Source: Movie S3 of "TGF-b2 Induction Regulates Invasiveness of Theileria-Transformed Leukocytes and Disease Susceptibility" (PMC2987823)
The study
The authors compare macrophages infected and transformed by the parasite Theileria annulata, from disease-susceptible Holstein-Friesian and disease-resistant Sahiwal cattle, and test what TGF-b signalling and Rho kinase (ROCK) do in their invasiveness, actin cytoskeleton and motility.

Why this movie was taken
It shows the untreated condition in a 3-D matrix; a companion movie uses the ROCK inhibitor H-1152. The cells are H7, a T. annulata-infected Holstein-Friesian macrophage line, embedded in fibrillar collagen in a glass-bottom dish and filmed 24 h later. Single panel, transmitted light (the methods state DIC), greyscale, with no fluorescent marker. The printed clock runs from 00 to 15 min. The caption gives 3 s intervals, but 201 frames over 15 min would be about 4.5 s apart, so the exact interval is unsure. Scale bar 10 µm.

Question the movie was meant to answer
How do the shape and surface of an infected macrophage behave over time inside a 3-D collagen matrix, and does the cell change position?

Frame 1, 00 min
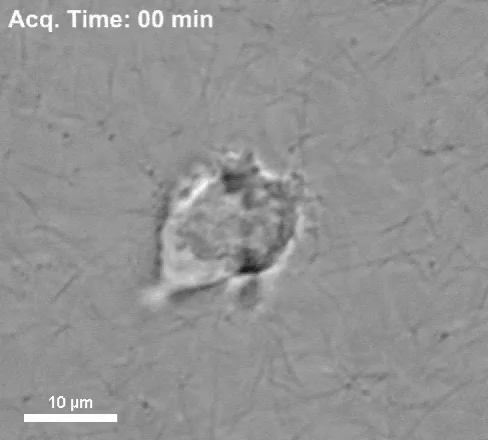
This is a bovine macrophage that *Theileria annulata* has transformed. From other work, the parasite's schizont lies free in the host cytoplasm and keeps the cell dividing and invasive, much like a tumour cell. Beneath the membrane, an actin cortex is tensioned by myosin II, which ROCK promotes by raising myosin light-chain phosphorylation. In a 3-D matrix, leukocytes and some tumour cells can move with little adhesion: cortical contraction raises internal pressure, and membrane bulges out as blebs where the cortex is weak or detached. The alternative is protrusion by actin polymerisation, as lamellipodia or filopodia. This untreated cell provides the reference for ROCK inhibition, testing which surface behaviour the cell uses and whether it moves the cell.

After 24 h in collagen the macrophage is compact, about 15 µm across, rather than spread and elongated, which fits a contractile cortex. It is not smooth or symmetrical, though: one end is drawn into a short taper, a knob of 2–3 µm projects beside it, and small irregular projections crowd the opposite margin. The knob may be a bleb, but one frame cannot show whether it is expanding or retracting. Fine collagen fibrils surround the cell without obvious alignment toward it. The granular interior does not let the schizont be told apart from nucleus and organelles.

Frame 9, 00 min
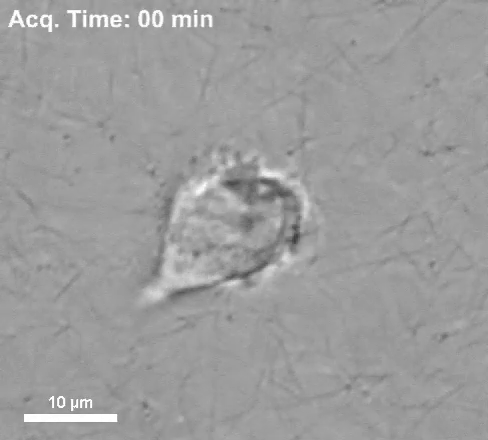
The macrophage is blebbing: within seconds a rounded, largely organelle-free bulge about 3 µm deep swells from the margin opposite the taper. The darker body edge stays visible beneath it, as expected if membrane has detached from the cortex and pressurised cytosol has filled the gap. That speed and shape favour pressure over an advancing lamellipodium. A second lobe then appears alongside, so detachment probably spreads along the margin.

The bulges shrink into a crumpled, studded rim and then a smoother edge, all within the first minute. In other blebbing cells, actin reassembles under the bare membrane and myosin II pulls it back; that is probably happening here, though neither protein is labelled. The knob beside the taper also recedes, supporting the idea that it was a bleb in retraction.

The taper holds its place, possibly anchored to collagen, and the body makes no clear advance. Blebbing has not yet become migration.

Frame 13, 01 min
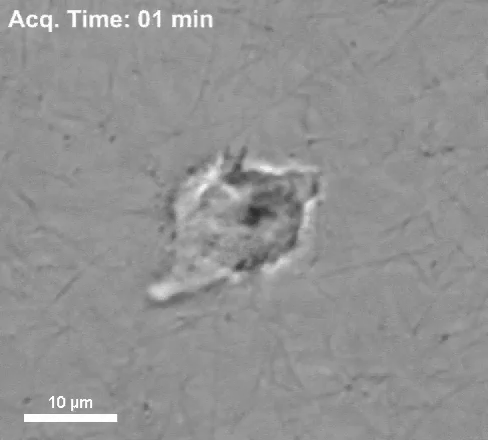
The macrophage is pushing out again opposite its taper, but this protrusion is angular instead of dome-shaped. Within roughly 10–20 s, thin edges extend from the shoulder, a clear, squared lobe fills in between them, and the margin becomes a corner about 2 µm beyond its former position. The inner line marking the earlier body edge fades there, so cytoplasm is probably flowing into the new space. A bleb squeezed between collagen fibrils could take this shape, but so could an actin-driven sheet; without an actin label I can't separate them.

Beside it, the crumpled rim resolves into a few straight spikes 2–3 µm long. These could be filopodia or retraction fibres, so pressure may not explain the whole surface.

At the opposite end, the taper narrows to a stalk with a rounded tip, and the tip draws in by about 1–1.5 µm. It is therefore less firmly anchored than I suggested, and rear contraction is probable. The cell now has a front–rear axis, but its body has barely moved.

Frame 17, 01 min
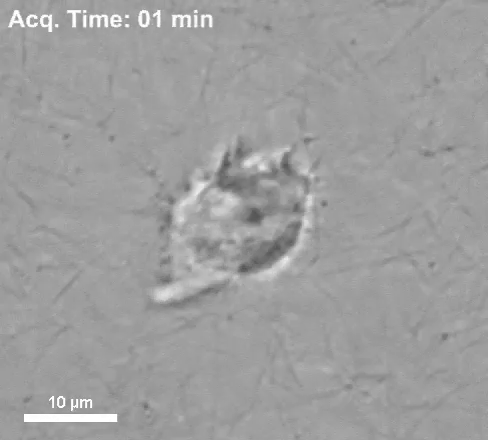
The macrophage is moving its protrusive activity along the same margin instead of building on the angular lobe. Over roughly 12–18 s, that corner softens and withdraws by about 1 µm. Late in the interval, the edge between it and the spikes pushes out about 2 µm as an uneven, clear lobe, flanked by the older spikes and a new dark point. Pressure released at a weak patch of cortex while the neighbouring patch is pulled back would produce this switch, but an actin-driven ruffle between spikes would too. The older spikes also reach about 1 µm farther out, which favours growing filopodia over passive retraction fibres, unless the rising margin carried them.

On the flank, the irregular rim smooths into a continuous arc, probably as cortical tension is restored. The taper becomes a better-defined rod, yet its tip hardly moves, so the earlier inference of rear contraction gains no support. The dark central organelle region also stays put: the cell is reshaping without translocating.

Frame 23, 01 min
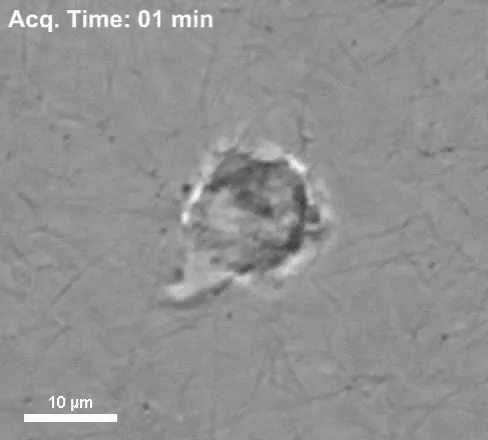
The macrophage inflates one bulge, pulls it back and starts another around the corner, all within about 20–30 s. Where the older spikes stood, a rounded knob about 2–3 µm wide appears almost at once on a short neck, then shrinks over the next 10–15 s into a low, crumpled edge. Fast swelling with slower withdrawal fits a bleb that is resealed by new cortex and contracted. This weakens my reading of those spikes as filopodia: they may have been folds of bleb membrane, although a thin point left on the shrinking knob suggests some fine processes are real.

As the knob recedes, the neighbouring flank raises a faint fringe and then small, dark lobes 1–2 µm out, perhaps where pressure finds the next weak patch.

The opposite flank and the taper's tip draw in by about 1–1.5 µm, so the body rounds up and rear contraction regains support. The front edge stays where it was, but because the rear closes up on it the body's centre, with a dark internal organelle, shifts roughly 1 µm away from the taper. That is a small first displacement made by shortening rather than by front advance; a slight focus change may exaggerate the inner detail.

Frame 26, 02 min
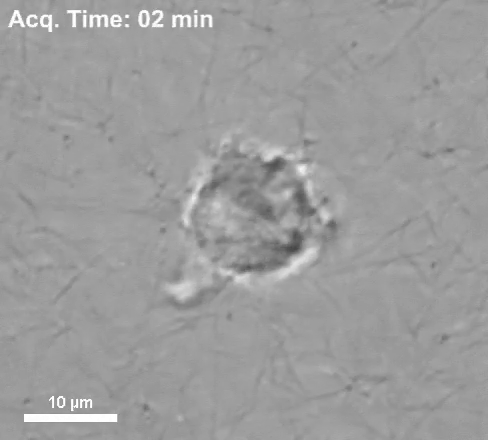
The macrophage is turning the small lobes on its flank into a blunt, clear protrusion while its body rounds up further. The separate dark lobes give way to a continuous, angular edge about 1 µm farther out, with organelle-poor space behind it and a few dark points at its tip. Most of this happens in one step of a few seconds, so pressurised cytosol joining neighbouring blebs is likely, although actin-driven folding remains possible. A slight focus shift may exaggerate the suddenness.

Next to it, the smooth, clear pad opposite the taper breaks into rounded lobes of about 1 µm, probably as new cortex crumples a withdrawing bleb.

At the rear, the body takes a rounder outline and its bridge to the taper becomes faint, while the taper's tip shifts by no more than about 0.5 µm. The tip may be held by collagen while cortical tension draws cytoplasm into the body, so rear contraction here is not rear release. The body's centre moves less than 0.5 µm in these seconds, but it already lies 2–3 µm from its first position, with most of the gain on the rear side.

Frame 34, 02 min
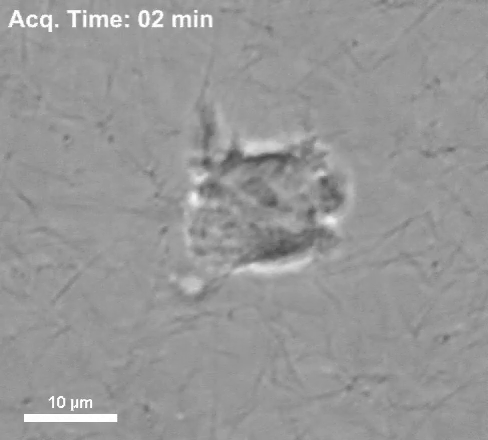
The macrophage reverses its rounding and becomes angular, probably because a contractile cortex pulls between points held by collagen. Over about 20 s, its corners extend while the margins between them straighten or bow inward. That shape suggests local anchorage, so this cell may not be moving wholly without adhesion, although fibrils could simply obstruct it.

Within the next 9 s or so, the concave flank between two corners bulges out by about 3 µm into a rounded lobe. Its speed favours a pressure-driven bleb, though dark material inside shows it isn't a clear bulge: organelles may have entered, or its membrane may be folded.

At the same time, a tapered process about 5–6 µm long appears at another corner, in line with a collagen fibril. That seems too fast for ordinary filopodial growth; cytoplasm may have been squeezed along the fibril, or a focus shift may have revealed an existing process. The old taper's tip shifts about 1–1.5 µm bodyward, hinting at rear release, and the central dark organelle moves about 1 µm the same way, as does the body's centre. The cell is therefore carrying its contents forward, not only changing outline.

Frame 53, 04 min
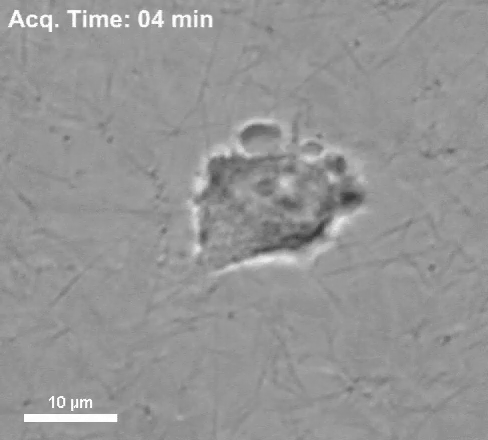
The macrophage pulls in its extensions, then blebs vigorously from the margin it had drawn inward. The fibril-aligned process shortens into a thick, blunt lobe and merges with the body within about 40 s, leaving the fibril in place. That passage through a cytoplasm-filled lobe suggests real retraction, though some focus change remains possible. The dark flank lobe also sinks back, supporting its identity as a bleb, and the opposite flank straightens as if under tension.

Small, rounded lobes then bead the formerly concave margin. By minute 4 a clear bleb about 4–5 µm wide stands there with a smaller one beside it, and the dark body edge persists beneath. This is the clearest sign yet of membrane lifting off the cortex; contraction probably raised the pressure that fills it.

At the rear, the taper's tip edges bodyward, then disappears as a distinct knob, probably drawn in or detached. The outline shifts about 1.5 µm away from it, and the central dark organelle follows by about 1.3 µm, so body and contents move together. Measured against the collagen, the body's centre is now between 5 and 6 µm from its starting place: the cell is migrating, in small steps.

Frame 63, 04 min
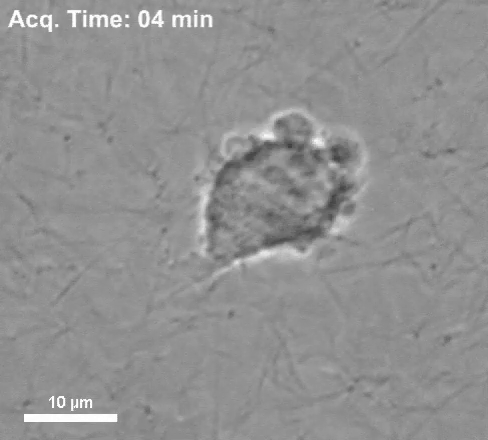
The macrophage is running through full bleb cycles while its contractile body pulls into a teardrop. The large clear bleb shrinks to a small bump within about 12–18 s and then merges into a studded edge, consistent with new cortex forming beneath its membrane. As it withdraws, the pointed corner farther along gives rise to a rounded bulge about 3 µm wide within 6–9 s, which then darkens and shrinks. A new bleb about 4 µm wide next appears beside the old site almost in one step, and lobes follow on both sides. Pressure is probably being released at one weak patch after another along this side.

The formerly flat, angular margin under the blebs becomes a dome, while the opposite end narrows to a point continuous with a thin strand, either a retraction fibre or an adjacent collagen fibril. The inner organelles shift about 1.5 µm toward the blebbing side and the body's centre by about 1 µm, so cytoplasm is following. The cell now lies about 6 µm from where it began, and its advance continues on the side where the blebs form; that is a coincidence in place and time, not proof that blebs drive it.

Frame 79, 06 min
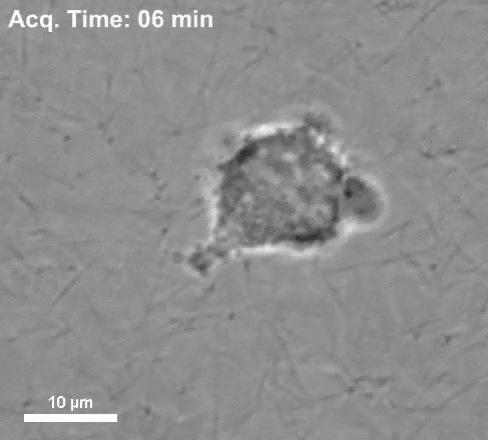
The macrophage is releasing pressure at both poles, so its blebbing is less polarised than in the last interval. The earlier blebs withdraw into a beaded rim and lobes about 2 µm wide come and go nearby, while the narrow rear point swells into a rounded knob over the line of the strand. The knob becomes a short stalk with a bulbous end, then crumples and draws bodyward by about 1–1.5 µm. Cytoplasm probably entered a bleb there and was pulled back; the rear had therefore probably kept an open connection when its tip disappeared earlier.

Meanwhile, the flank beside the blebbing margin becomes a smooth, dark arc, perhaps a tightening cortex. A small lobe forms at its corner; within roughly 10–15 s a bleb about 4 by 5 µm stands on the arc itself. Its sharp base, even interior and single dark granule fit cytosol filling space beyond a cortex that holds back most organelles.

The body rounds up, and its blebbing side hardly advances over this interval. The centre still gains somewhat under 1 µm, and the rear knob now lies about 6 µm from the original taper tip, so the rear is following the body.

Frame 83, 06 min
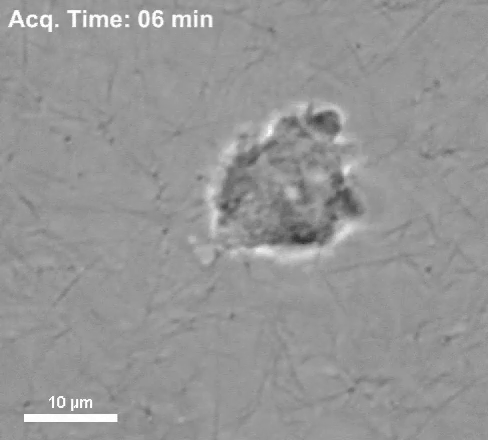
The macrophage is withdrawing one bleb while opening two more around the corner, on the margin opposite its rear, so the cycle of detachment and contraction overlaps between sites. The 4–5 µm bleb on the arc keeps its rounded form at first, shrinks by about 1 µm as the new pair appears, then collapses into a dark wedge roughly 2 µm deep. New cortex has probably formed beneath it and contracted; fluid squeezed from it may help fill the new blebs, but general cortical pressure would suffice.

The pair, each about 3–4 µm wide, inflates essentially in one step from the crumpled rim. A narrow cleft separates them, perhaps where cortex still holds the membrane or a collagen fibril indents it. One soon darkens and crumples; its neighbour stays round.

The rear stalk fades and its tip turns from dark to bright, so it may have left the focal plane rather than retracted. The central body stays nearly put for these few seconds: vigorous blebbing can go on without a step forward.

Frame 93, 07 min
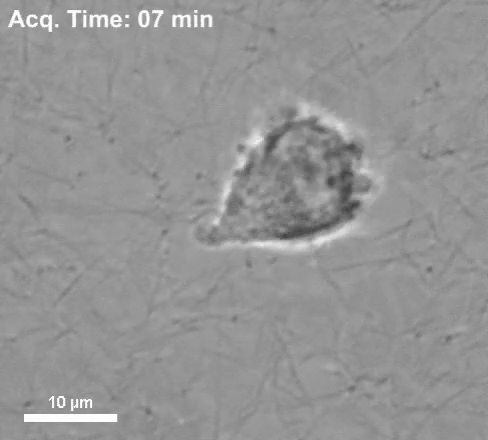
The macrophage tightens into a teardrop, and its blebs become smaller and shorter-lived. The pair opposite the rear breaks into small lobes and withdraws within about 20 s, leaving a dark, continuous arc with an organelle-poor zone behind it. Recovered cortex may be squeezing the body there, though that zone could be the nucleus coming into focus.

New blebs about 2.5 µm wide then appear almost together on both flanks. One stands on a narrow neck, as if membrane had escaped through a small gap, and dwindles to dark points within roughly 10 s. The other replaces the collapsed wedge, which had first become spiky, then shrinks too, so spikes again accompany bleb withdrawal.

At the rear, the bright tip fades and a darker knob joined to the body thickens about 2 µm away, nearer the front. Cytoplasm is probably filling a new rear end rather than the old one, so the former tip may have been let go or drawn in. The adjoining flank draws in by about 1.5–2 µm and the body's centre advances by about 1 µm, bringing it to about 8 µm from its start. Rear and body thus take a step together.

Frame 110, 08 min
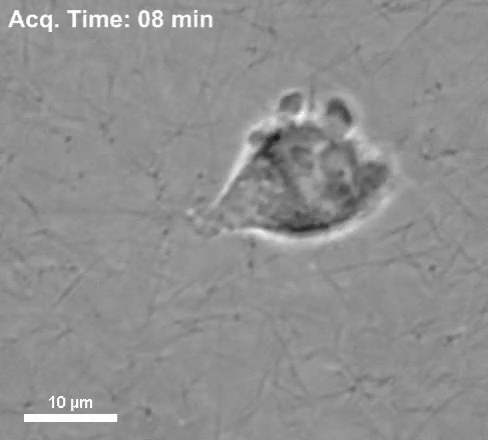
The macrophage is blebbing at both ends in turn, as expected if one contractile body vents pressure wherever its cortex gives way. Opposite the tail, a bleb about 2 µm wide is followed within roughly 10–15 s by two larger ones; as these shrink, another swells at the neighbouring corner, then collapses.

Meanwhile the tail knob rounds into a smooth bulb about 2.5–3 µm wide. This supports cytoplasm entering the rear, where the bulb persists longer than its counterparts. It then crumples into a small, studded remnant as the opposite margin pushes out a wedge with a clear lobe. Cytosol squeezed from the rear could help fill that wedge, though the timing alone cannot prove flow.

By minute 8 the wedge carries a dark lobe, and two blebs on constricted bases stand on the adjacent flank, probably where membrane escaped through small cortical gaps. The body narrows and its flank toward the tail straightens, suggesting tension. The front and the body's centre move forward by about 1–2 µm while the tail stays in place, so this part of the advance is made by stretching.

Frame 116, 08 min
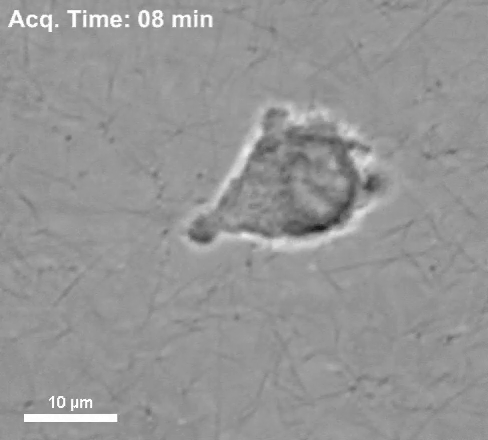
The macrophage reverses its front–rear exchange: over about 20–30 s the tail refills while the opposite wedge collapses. The crumpled tail re-inflates almost in one step, then rounds into a smooth bulb about 2.5–3 µm wide, so the remnant still opened into the cell body. The wedge is largely intact at that point and withdraws over the following steps, so cytosol draining from it did not start the refilling; general cortical pressure, or shrinking of a bleb on the flank, is likelier. Later flow toward the tail remains possible.

The two flank blebs shrink in sequence, and a bleb about 2 µm wide pops out between them and the wedge. It dwindles, and a thin dark spike soon stands in its place, which favours some spikes being folded bleb membrane, although a fibril coming into focus could look similar. Another bleb then appears abruptly at the shoulder.

The front body edge settles into a dark arc, perhaps recovered cortex, 2–3 µm behind the former wedge. The earlier stretching was therefore mostly transient: the body's centre falls back by about 1 µm, but keeps the ground won before it, over 8 µm from the start.

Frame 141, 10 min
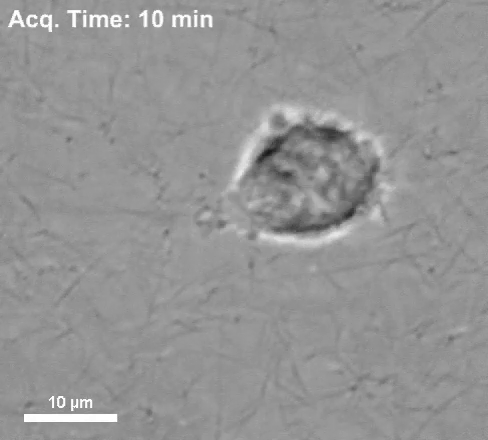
The macrophage is pulling its rear into the body, the fastest rear retraction so far. The tail bulb persists for about a minute, then crumples into a studded stalk. Over the last 12–18 s the taper gives way to a rounded rear 4–5 µm nearer the body, leaving small dark remnants, perhaps membrane still held by collagen or a thin tether. Contraction of the rear cortex probably drives this. The tail has faded and returned before, so release isn't certain, but the rounding of the whole rear makes focus alone unlikely.

At the opposite margin, a clear bleb about 3.5 µm wide appears on a narrow neck and collapses, and another follows at the adjacent corner. This second site later merges into a smoother edge, and the dark body margin there ends about 2 µm beyond its earlier arc. Cytoplasm has probably filled space opened by blebbing, so some bleb volume may be kept. Granular contents shift too, and the body's centre regains somewhat under 1 µm. The outermost front has hardly advanced, so this is mainly the rear catching up with a body already about 9 µm from its starting place.

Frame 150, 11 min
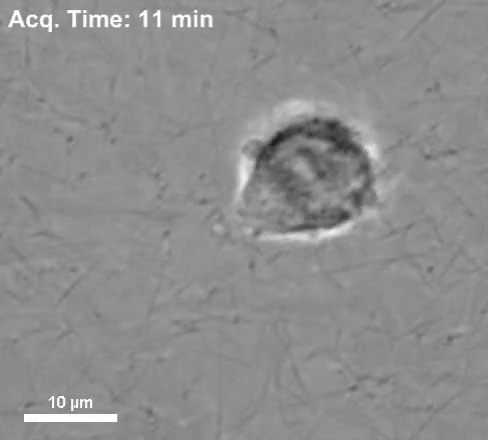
The macrophage keeps its rear rounded, but its front stalls. Over several seconds, clear blebs up to about 3 µm deep lift off the front, with the dark body edge behind them. They then collapse, and that edge ends close to where it began, up to about 1 µm back on one side.

Pressure next escapes around the corner: a dark-centred bleb 4–5 µm wide rises on the neighbouring flank as the front blebs disappear. Instead of simply deflating, it broadens into a dome. Two nested dark arcs mark its place, perhaps the old cortex and a newly built one enclosing the bleb's cytoplasm, though a focus change could also double the edge. This supports some bleb volume being kept, but sideways. Meanwhile a bleb of about 1 µm on the opposite flank comes and goes within roughly 25 s, and another appears nearer the rear.

The tail does not refill, and its remnants shift about 1.5 µm bodyward, favouring retraction with a lingering tether. The body's centre gains less than 0.5 µm: after its earlier advance, the cell is nearly pausing.

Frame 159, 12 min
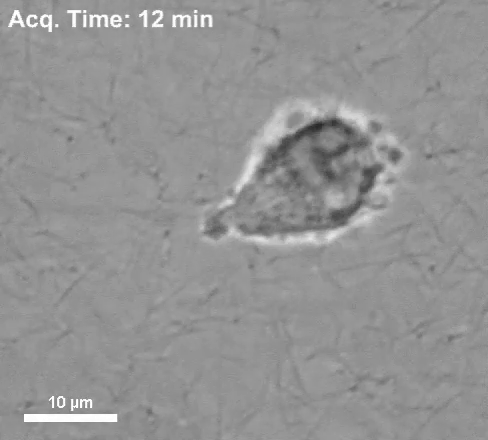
The macrophage refills its tail and becomes a teardrop again, so the rounding of its rear was not a complete release. The small remnants swell within about 10–20 s into a round bulb roughly 2 µm wide, then a darker knob joined to the body by a short neck, about 1 µm nearer the front than the tail before it. A thin tether probably remained open, letting pressurised cytosol back in, though a return to focus may add to the effect.

The nested arcs also resolve. The inner one fades while the outer becomes a smooth, dark rim, supporting new cortex replacing old around retained bleb cytoplasm. Small blebs come and go on that flank and its front corner.

Late on, the rim opposite the tail breaks at one corner. Pale space opens there, and lobes of about 1 µm appear 2–3 µm beyond the body edge, as a local cortical rupture would produce. A dark line also curves inward from the gap; it could be broken cortex, but also the edge of the nucleus or another organelle. The body's centre gains only about 0.5 µm, so the cell mostly stretches from its tail.

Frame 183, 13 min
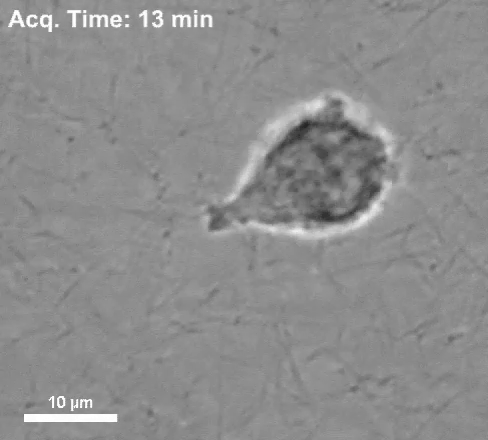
The macrophage makes its largest thrust so far at the front, then pulls most of it back over about 20 s. The broken rim first reseals into a round, dark arc. A bleb 2.5–3 µm wide rises and disappears at one corner, clear lobes follow at the other, and dark crumpled remnants are left. The front body edge then pushes out by about 3–4 µm, leaving organelle-poor space behind it and a dark bleb beyond. Cortex probably gave way broadly, with contraction behind driving cytosol in, and new cortex then pulled the front back into a rounded shape.

The recoil is not complete. The rounded front rim settles about 1 µm beyond its place before the thrust, and the body's centre ends roughly 0.5 µm ahead. A thrust that keeps a small part of its gain would let the cell advance in a ratchet-like way.

The dark line running inward persists after the rim reseals, so it is more likely a nuclear or other internal boundary than broken cortex. On the flank, a 3 µm spike shortens, and blunt lobes later stand near its site, consistent with folded bleb membrane refilling. The tail knob remains and creeps forward by about 1 µm, so it holds the rear only loosely.

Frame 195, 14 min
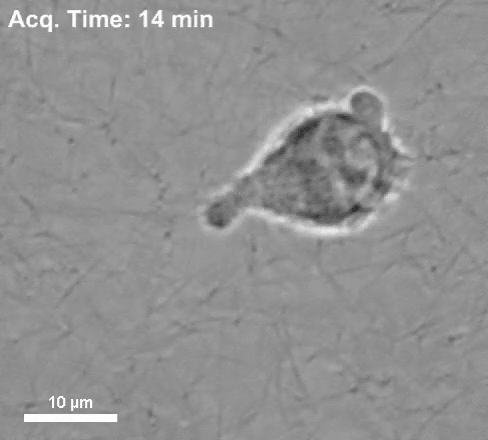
The macrophage repeats its front thrust and recoil, and this time the recoil appears to push cytoplasm into the tail. Over roughly 10–15 s, small spikes at the front give way to a squared, organelle-poor lobe about 2–3 µm deep, probably where cortex yields across much of that end. Rounded blebs then bud from its rim, one about 2.5 µm wide at a corner, before the whole front pulls back to a dark arc with crumpled remnants outside.

The tail stays small and crumpled during the thrust, then fills into a bulb as the front rounds, and its neck widens from about 2 to 3 µm. That order supports rearward flow driven by front contraction, as I could not argue for the earlier refilling. Pressure also escapes at the front corner, where a smooth bleb 3–4 µm wide appears within about 10 s.

Pale, rounded areas behind the front may be nucleus or retained clear cytoplasm; a focus change probably helps reveal them. Again the recoil gives back only part of the gain: the front edge and the body's centre both finish about 1 µm farther on, while the tail moves by about half that.

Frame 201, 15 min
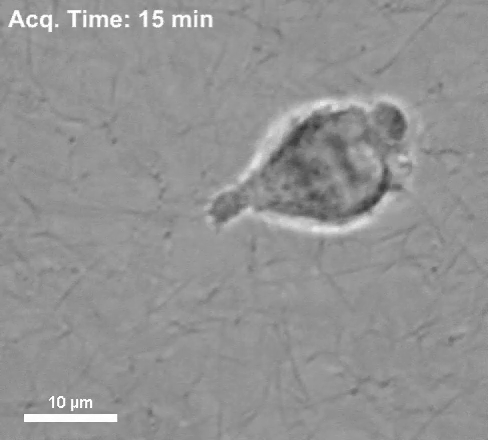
The macrophage ends the movie still in its bleb cycle, replacing one front-corner bleb with another beside it. The smooth 3–4 µm bleb sinks to a low, pale dome over roughly 10–15 s. The dark line beneath it fades and the outer margin joins the body outline, so the old cortex has probably broken down under a newly built one, keeping some of the bleb's cytoplasm. As it sinks, a crumpled lobe appears on the front next to it, then a rounded bleb about 3.5 µm wide inflates there in one step and soon darkens. Weakened membrane attachment next to the old site would explain this.

The rest of the front tightens into a smooth, dark arc, while the tail bulb crumples to a narrower tip. Tail cytosol may help fill the new bleb, but the timing doesn't prove it.

The body's centre gains a last 0.5 µm or so, which brings it about 12 µm from its first position; the tail has moved about 11 µm. Over 15 minutes this untreated macrophage has therefore shifted by nearly its own length while blebbing throughout, probably powered by cortical contraction. Whether ROCK drives this needs the H-1152 comparison.

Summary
This *Theileria*-transformed macrophage reshapes by blebbing and slowly moves through collagen. Pressurised cytosol probably lifts membrane off weak cortex, then new cortex forms and contracts; actin and myosin are unlabelled. Blebs inflate within seconds and mostly shrink over roughly 10–20 s, crumpling as they go. From minute 0 to 4 they appear on several margins while the body rounds, turns angular and draws in its taper. From minute 6 to 10 they appear at both ends. From minute 12 to 15 the cell is a teardrop with a recurring bulb at its tail and two broad front thrusts that mostly recoil.

Against the nearly stationary collagen, the body centre moves about 12 µm by minute 15, roughly 0.8 µm/min. It does so in small steps, usually 0.5–1.5 µm in each interval described, with one clear step back near minute 8. The rear travels about 11 µm: some 6–7 µm by minute 6 and nearly 9 µm by minute 7. It then creeps by less than 1 µm until minute 12 before moving again.

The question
The movie answers clearly for this one cell. Its surface blebs throughout, as the rounded front blebs at minutes 6 and 15 show, and its shape cycles between compact (start of minute 2), angular (minutes 2–4), teardrop (7–10 min), rounded (10–11 min) and teardrop again (12–15 min). It does change position: comparison with collagen landmarks shows the whole body, its organelles and its rear advancing away from the original taper, by nearly a cell length. About 7 µm comes by minute 6, then progress slows. The same line averages about 0.5 µm/min in collagen in later work (PMC3782453), so this pace is plausible.

What drives the advance is only partly answered. Blebbing and movement coincide, but also come apart: around minutes 6 and 11 the cell blebs hard and hardly moves. In the companion movie, one cell under H-1152 keeps a smooth, round body without visible blebs and shifts by less than 0.5 µm, while spiky projections beneath it stay active. That fits ROCK being needed for blebbing and body movement but not for every protrusion, as the later study also concluded for movement (PMC3782453). It is one cell against one cell, so how typical they are needs more cells.

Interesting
1. Some bleb gain may be kept. Near minutes 11–12 and at 15, an outer rim replaced the inner edge instead of the bleb fully retracting. After the front thrusts of minutes 13 and 14, the front edge settled about 1 µm beyond its earlier place each time. Small retained gains could add up to net advance. Moderately sure; a focus change could mimic nested edges. Image labelled membrane and F-actin in 3-D and compare retained bleb volume with displacement.

2. The tail repeatedly collapses and refills, notably at minutes 8 and 12–15, often slightly nearer the front. It may be an open tether that takes cytosol when the front contracts, delaying rear release. Sure of the refilling, unsure of the flow. Track cytoplasmic particles, or cut the tail neck with a laser and watch front blebbing.

3. Collagen landmarks shift by less than about 1 µm, most of it drift shared by the whole field, while the cell moves about 12 µm. This could mean low traction and squeezing through existing gaps, though stiff fibrils would also resist, and fibrils touching the cell could not be measured. Low confidence. Test with bead-based traction measurement, integrin blockade and protease inhibition.

